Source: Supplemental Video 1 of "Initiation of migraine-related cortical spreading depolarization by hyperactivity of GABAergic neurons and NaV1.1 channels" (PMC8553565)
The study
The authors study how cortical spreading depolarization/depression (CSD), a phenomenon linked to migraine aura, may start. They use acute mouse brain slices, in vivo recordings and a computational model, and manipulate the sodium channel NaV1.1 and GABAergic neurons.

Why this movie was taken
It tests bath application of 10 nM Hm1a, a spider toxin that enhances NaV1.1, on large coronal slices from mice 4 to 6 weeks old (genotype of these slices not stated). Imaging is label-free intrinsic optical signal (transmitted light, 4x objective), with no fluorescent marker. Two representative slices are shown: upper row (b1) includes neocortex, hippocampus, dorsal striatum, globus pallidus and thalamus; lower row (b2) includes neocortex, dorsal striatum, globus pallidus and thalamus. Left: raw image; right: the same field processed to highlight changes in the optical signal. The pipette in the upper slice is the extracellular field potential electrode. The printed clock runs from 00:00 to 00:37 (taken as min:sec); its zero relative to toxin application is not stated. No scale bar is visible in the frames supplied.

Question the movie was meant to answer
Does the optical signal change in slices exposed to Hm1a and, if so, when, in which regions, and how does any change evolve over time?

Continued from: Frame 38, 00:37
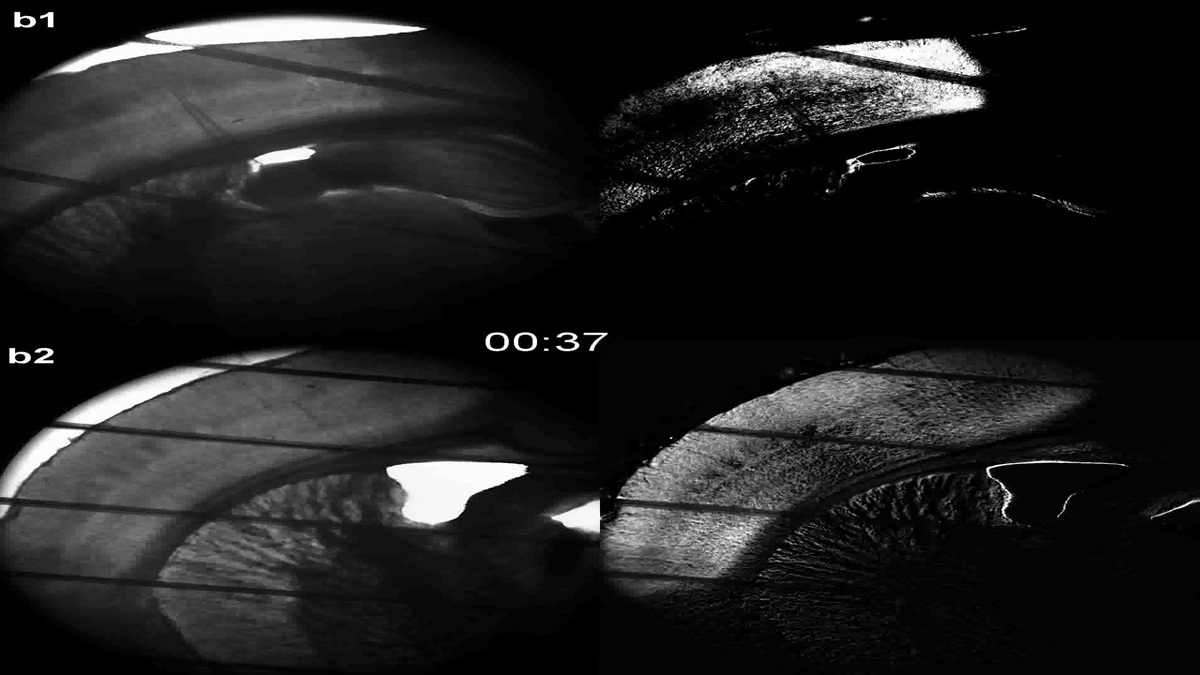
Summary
Neocortex is excitable grey matter in which GABAergic interneurons, many relying on NaV1.1, normally restrain glutamatergic neurons. Hm1a increases persistent sodium current and should drive these cells harder; modelling suggests potassium can build up even without faster firing (PMC8345895). If potassium outpaces clearance, neurons depolarize together, lose ion gradients and swell, which changes light scattering.

The processed fields are blank at 00:00. Cortex responds by 00:01 in both slices: in the lower, two foci merge by 00:05; in the upper, a weak core ignites and a ring expands around it. By 00:08 both responses travel as waves, probably because each depolarized zone releases potassium and glutamate that ignite the next. The upper front reaches the electrode's narrow end at about 00:09 to 00:10, passes laterally above the striatum from about 00:19 and advances medially until 00:37. Allowing for the stretched display and a cortex about 1 mm thick, it slows from about 4 to about 2.5 mm per minute; KCl-triggered waves in other mouse slices run at about 2.2 (PMC12136302). The lower front moves similarly until about 00:30, then seems to slow in the dim field margin. Behind both waves, middle and deep layers dim while a superficial band persists. Dimming starts around the upper origin from about 00:11, perhaps as cells recover volume or dendrites bead.

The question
Yes: the optical signal changes in both slices exposed to Hm1a. It starts in neocortex by 00:01, grows into a strong patch or ring by 00:05–00:08, and travels through cortex until 00:37, bounded on its deep side by the callosum. Striatum and hippocampus show no travelling wave, although the paper's KCl movies (Supplemental Videos 3 and 4) show that both can carry one visible to this imaging. Thalamus and pallidum show none either, but are dim, so weak changes could be missed. Striatal texture and border lines (00:17, 00:37) fit displacement.

The movie answers where and how clearly, but when only partly, because clock zero relative to toxin application is unknown and both responses begin almost at once. Pattern and speed fit spreading depolarization, but no field-potential trace, toxin-free control or cell-type evidence is shown.

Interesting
1. Lower cortex may ignite at several sites: two foci at 00:03, and lateral cortex that brightens faintly from 00:03, before the front arrives, with a spot by 00:08. The toxin may bring a broad cortical zone near threshold. Moderately sure; the lateral signal could instead be uneven swelling. Repeated trials with potassium-sensitive electrodes or calcium imaging of interneurons and pyramidal cells would test whether sites recur and which cells fire first.

2. The upper core ignites first yet swells least, and in both slices middle and deep layers dim while superficial ones stay bright. In the paper's KCl-triggered cortical wave (Supplemental Video 2) the deeper wake falls to or below its starting brightness within seconds, while part of the superficial tissue stays brighter, so layering need not be specific to Hm1a. Its cause is uncertain. Two-photon imaging of labelled dendrites and astrocytes during the optical recording would separate recovery from beading.

3. The lower wave's lateral edge barely moves after 00:17, stopping just beyond a holding thread, although cortex continues. Deep cortex beyond it changes by only about 2%, whereas comparably dim medial cortex brightens by about half, so poor light alone does not explain the stop. Lateral cortex may be less excitable. Moderate confidence: the thread could contribute, though waves pass beneath other threads. Moving the thread and measuring local potassium thresholds would tell.

